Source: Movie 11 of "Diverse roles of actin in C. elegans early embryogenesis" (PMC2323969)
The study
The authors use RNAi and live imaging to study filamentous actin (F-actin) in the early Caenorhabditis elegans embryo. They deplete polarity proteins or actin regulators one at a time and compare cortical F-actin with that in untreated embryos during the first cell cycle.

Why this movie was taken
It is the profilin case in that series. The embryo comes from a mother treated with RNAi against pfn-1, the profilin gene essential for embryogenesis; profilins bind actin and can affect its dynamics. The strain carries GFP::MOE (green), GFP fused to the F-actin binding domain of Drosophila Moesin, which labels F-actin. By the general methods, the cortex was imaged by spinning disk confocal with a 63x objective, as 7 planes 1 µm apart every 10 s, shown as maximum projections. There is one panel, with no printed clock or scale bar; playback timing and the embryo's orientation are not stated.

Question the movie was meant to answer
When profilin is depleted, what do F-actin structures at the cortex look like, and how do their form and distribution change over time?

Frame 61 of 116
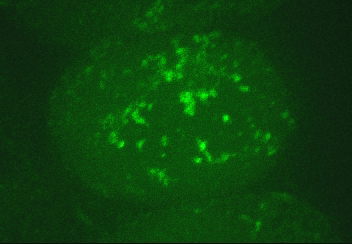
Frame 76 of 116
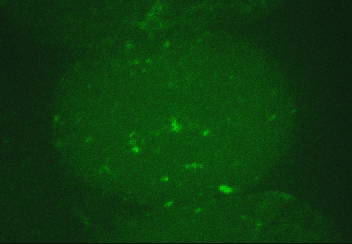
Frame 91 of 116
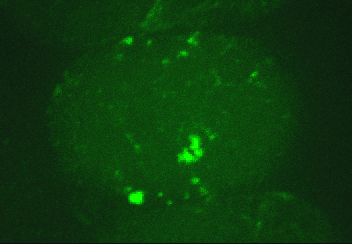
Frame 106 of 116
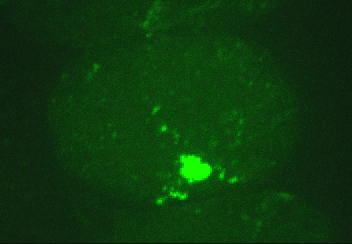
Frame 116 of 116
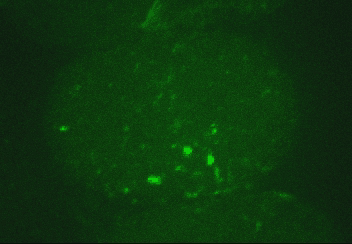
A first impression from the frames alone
A broad open loop condenses into one very dense F-actin mass. Seen: two compact clumps at frame 99, an open loop with a heavy side at frame 102, and one compact mass that reaches the display limit at frame 106. Earlier clumps condense far less. This suggests that contraction and local linkage remain strong although no continuous meshwork is visible. Inference: myosin II closes the loop and, because the surrounding cortex offers little resistance, the collapse runs to completion. Saturation limits any claim that material is conserved, and new assembly at one side could contribute.

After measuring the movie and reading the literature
Actin ring closes into one clump without profilin
In one worm embryo depleted of profilin, bright actin patches form a broad ring that shuts within two to three frames into one dense clump, an event the authors themselves point out in their text and whose driving force was not tested here.

Not tested, and not testable with these files: whether myosin II closes the ring, whether the surrounding cortex offers little resistance, and whether the event repeats in another profilin-depleted embryo. Only one such movie is supplied.

Profilin supplies actin for filament growth. An embryo depleted of it fails to build the normal cortical meshwork, gathers actin into puncta and clumps, and does not divide. The first reader noted that late in this movie a broad loop of actin condenses into one very dense mass. That is seen, once, in one of one embryo: an open ring at frame 101, inner radius falling from about 36 to 16 pixels one frame later, and a single compact mass by frames 104-106. Outline, background and static streaks stay steady, so refocusing is not the reason.

Three measurements go against the simple reading. The two clumps of frame 99 move apart as the loop appears before they come together. Bright signal rises 1.7- to 2.9-fold from frame 100 to 102, depending on threshold and capping, while the rest of the embryo loses at most about a fifth of that amount, so gathering of visible material is not enough; assembly or inflow from outside the imaged depth must add to it. And collapse is not the rule: a fainter loop at frames 62-66 shrinks but ends as a band that scatters, and the dense mass itself drifts and fades within about six frames.

The likeliest explanation remains residual, mispositioned contraction of a patchy cortex during mitosis, with added material. The inward movement around the rim supports contraction and local linkage. The weak nmy-2 depletion movie cannot test myosin, because profilin is present and the cell divides. None of five other movies has a component of comparable size: 5.15% of embryo area here against at most 1.36%. Ring closure itself was checked there only in sampled frames.

The source paper reports the event outright: this movie 'shows a striking ring-like formation of cortical actin-rich structures that appears to contract into a single aggregate', read as residual contractile activity. Figure 3 stops before it; Figures 1, 2 and 4 do not show it. Later work found fast, short-range motion of myosin in profilin-depleted zygotes, and rings collapse to clusters when treadmilling is low in simulations and T cells. The finding belongs to the original authors. What is left is the signal gain, which one clipped projection cannot assign to assembly.

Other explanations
1. Assembly wave: actin or GFP::MOE assembles at the rim and then to one side. For: the 1.7- to 2.9-fold gain at every setting tried. Against: clumps keep rough identity while moving inward, upper y about 104 to 121 px, lower about 190 to 171 px at 101-102. About 22% as main cause, likely as a contributor.
2. Projection: cortex moves into the 7-plane stack from below or the flank, so 3D movement looks like closure and signal appears. For: sudden appearance at 101, signal gain not matched by loss elsewhere. Against: steady outline and background. About 6% as whole cause, plausible as a source of the gain.
3. Display or editing artefact: saturation is real but ring geometry and the gain survive a cap at 150; no step at these frames. Under 2%.
4. Actin comet: comets are about 1 µm wide and reduced in pfn-1(RNAi) (Figure 4); comets in the comet movie are short moving streaks. Under 2%.

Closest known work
Nearest: PMC2323969 (opened), the same event in the same movie, in words, with the contractile reading. Left over: only the measurements (radius, signal gain, dispersal).
PMC6226289 (opened at passages): pfn-1(RNAi) zygotes, NMY-2::GFP, short-range and extreme fast flow on about 15 s timescales; same depletion and cell, myosin not actin; no ring closure in the passages read.
PMC9678364 (opened at passages): simulations and T cells, low treadmilling or high myosin collapses rings into clusters; different cells, no profilin depletion in the passages read.
PMC5354522 (opened at passages): contractile instability in the C. elegans zygote, restrained by a RhoA oscillator; different perturbation.
PMC9618044 (opened, abstract and significance): ring myosin aggregates hierarchically without turnover, in isolated rings in cell ghosts.
Severson 2002 (pfn-1, cyk-1) is known only through citations; not opened.

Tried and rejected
Splice or refocus at 100/101: outline, background and streaks steady. Simple closing of the two clumps of 99: spacing doubles first. Conservation of visible material: rejected by threshold sweep, cap at 150 and outside-window sum. nmy-2(RNAi) movie as a myosin test: weak depletion, profilin present, cell divides. Compact objects in par-1 and comet movies as repeats: comet-like. Automatic ring search is unreliable before 101 and at 103, and rough at 62-65 (its 61-65 radii are 31.9, 38.0, 40.1, 22.0, 22.2, centres shifting). Unthresholded sums outside the window include bleaching drift.

